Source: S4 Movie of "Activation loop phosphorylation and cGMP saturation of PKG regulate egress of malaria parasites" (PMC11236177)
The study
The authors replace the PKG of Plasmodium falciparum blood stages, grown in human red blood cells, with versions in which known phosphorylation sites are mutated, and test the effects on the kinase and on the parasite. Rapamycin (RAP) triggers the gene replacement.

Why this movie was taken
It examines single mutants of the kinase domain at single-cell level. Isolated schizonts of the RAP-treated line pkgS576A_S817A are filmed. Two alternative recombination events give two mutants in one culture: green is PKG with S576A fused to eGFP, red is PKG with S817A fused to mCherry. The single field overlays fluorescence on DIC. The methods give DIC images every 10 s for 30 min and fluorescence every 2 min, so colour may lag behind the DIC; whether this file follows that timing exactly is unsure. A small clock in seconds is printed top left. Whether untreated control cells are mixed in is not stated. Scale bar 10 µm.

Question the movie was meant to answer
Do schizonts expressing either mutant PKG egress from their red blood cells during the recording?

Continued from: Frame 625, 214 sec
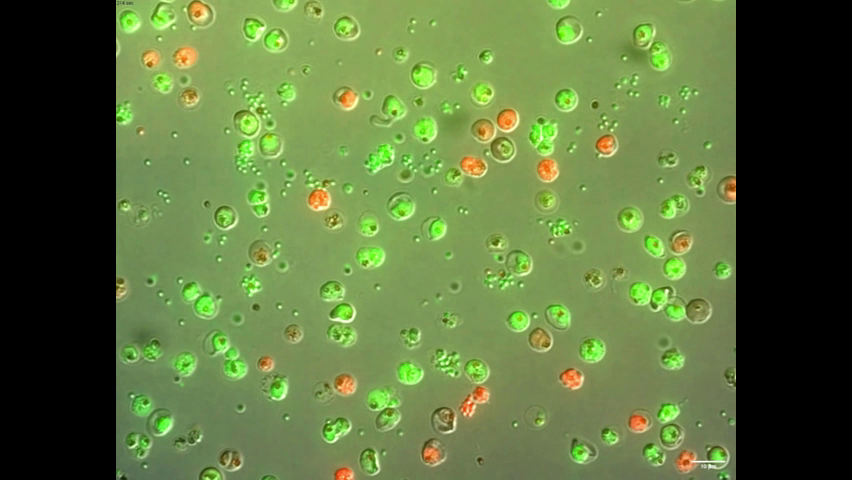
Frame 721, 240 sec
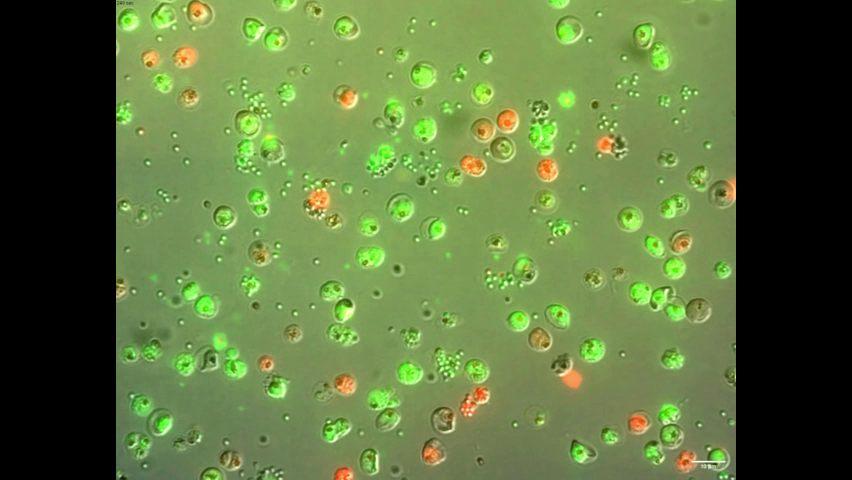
S817A-mCherry egress is not a single exception: two more schizonts open. About midway, the lobed S817A schizont, mCherry-positive in register until then, loses its bright rim between consecutive DIC images, and groups of daughters come apart beneath it, where only S576A daughters lay above before. To the right of the upper S817A group, beyond the S576A cell that opened earlier, a compact S817A parasite keeps its rim until the last few images, then opens into dark daughter groups beside its outdated mCherry signal. PKG lacking phosphorylatable S817 therefore seems able to complete the pathway repeatedly, which weakens a "rarer or slower" reading.

Two S576A-eGFP schizonts open as well. One, above the earlier opened S576A cell, loses its rim in the first quarter of the interval and becomes a ball of distinct daughters, which only then drifts against that clump. Late on, another at the lower edge of the field releases separate merozoites.

The S576A cell with the flap rounds up, while the flap stays outside the rounded body as separate pale lobes. That fits host membrane being shed from a compact parasite better than a cell merely turning, and no daughters are released. The lumpy S817A schizont at the lower right slides off its signal again with its daughters held together.

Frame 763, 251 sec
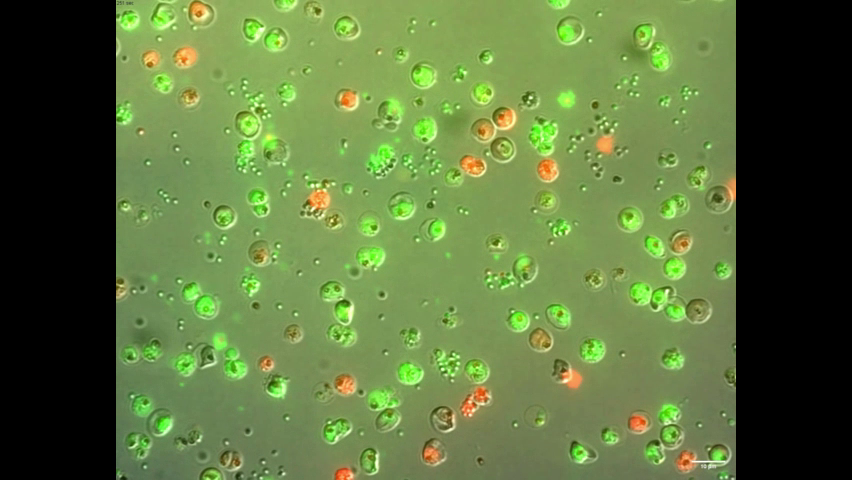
An S817A-mCherry schizont's egress proceeds to wide dispersal. The daughters just released right of the upper S817A group, already without a host rim, separate from the first images onward and by the end lie many micrometres away on all sides, with dark pigment-rich clumps among them. Scatter like that of S576A cells argues against weak expulsion as a general S817A defect.

An S576A-eGFP schizont in the upper-left corner also opens within the first few images: its smooth edge breaks up and dark daughters spill from one side, then stay clumped against their outdated eGFP signal. The S576A ball of daughters that had reached the opened S576A clump moves away from it. It has no host rim and a few loose bodies at its edge, so it is probably a completed release whose daughters still cohere.

The S576A cell with the flap keeps a compact rounded body, and the pale lobes beside it become rounded bodies. This is probably host membrane pinching into vesicles, without daughters scattering.

The lower-right lumpy S817A schizont rolls partway back toward its signal, still together. The daughters beneath the lobed S817A schizont stay mostly clumped and await refreshed fluorescence.

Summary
Each schizont holds daughter merozoites inside a vacuole membrane within the red cell. In other work, cGMP-activated PKG triggers calcium release and SUB1 discharge, which lead to rupture of the vacuole and then the host membrane. Here roughly 80 labelled parasites expressed S576A-eGFP and about 20 S817A-mCherry.

Some S576A daughters were free from the first image, at clock 48. A further S576A schizont ruptured by 80 sec, two more by 120, and a wave of about five opened between 134 and 160. Later ones opened by 172, 200, 240 (two) and 251, about 13 in all. Refreshed fluorescence at 94, 134, 174 and 214 put eGFP on separate daughters.

S817A releases were fewer. One schizont opened by 160, and its daughters carried mCherry at 174. The lobed cell lost its rim and came apart at about 229, and a third opened at about 240 and was widely scattered by 251. Most schizonts of both genotypes were still closed at the end. The clock advances by about one with each new DIC image, and fluorescence refreshes every 40 images rather than the 12 implied by the methods, so its "seconds" are probably image counts rather than elapsed time.

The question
Yes, schizonts expressing either mutant egress. S576A is clear: intact labelled cells ruptured throughout, and daughters carried eGFP at the next exposures. S817A is also clear, from fewer cells: the first release has mCherry on separate daughters, and the other two were mCherry-positive in register until their rims vanished. Those two releases were not followed by a fresh fluorescence exposure.

The movie answers the stated question clearly but compares the mutants only partly. About 3 of 20 S817A and 13 of 80 S576A parasites opened, similar approximate fractions, so S817A's later first release needs no explanation beyond small numbers. Without wild-type controls or matched ages in this field, it cannot show normal timing or efficiency.

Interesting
1. Release varied within each genotype. Some daughters scattered several micrometres, while others stayed clumped, including the first S817A release. Host-membrane tension, daughter adhesion or incomplete vacuole breakdown may differ. The variation is clear, its cause a guess. Fast imaging with vacuole and red-cell membrane markers, plus osmotic changes, would test it.

2. Several S576A-infected red cells lost or reshaped the host membrane without freeing daughters. One at the upper left and one left of centre lost their bright rim abruptly, at about 125 and 140, and kept their parasites together to the end. A third, at the lower left, went from a beaded rim to a ring of vesicles, and a fourth shed a flap that became rounded lobes. Host-cell leakage may have become uncoupled from daughter release, or these parasites may be dying. I am confident of the membrane changes, not of the cause. A permeability probe, membrane dye and calcium reporter could distinguish these.

3. Parasites sharing one host cell may not egress together. An S576A-infected cell opened by 172 into one loose clump and two lobes that stayed compact, and the first S817A release left a compact mCherry-positive partner attached. If these cells held more than one parasite, readiness is set within each vacuole rather than by the host cell. Multiple infection is my inference, with moderate confidence. A vacuole-membrane marker and per-parasite calcium imaging would test it.

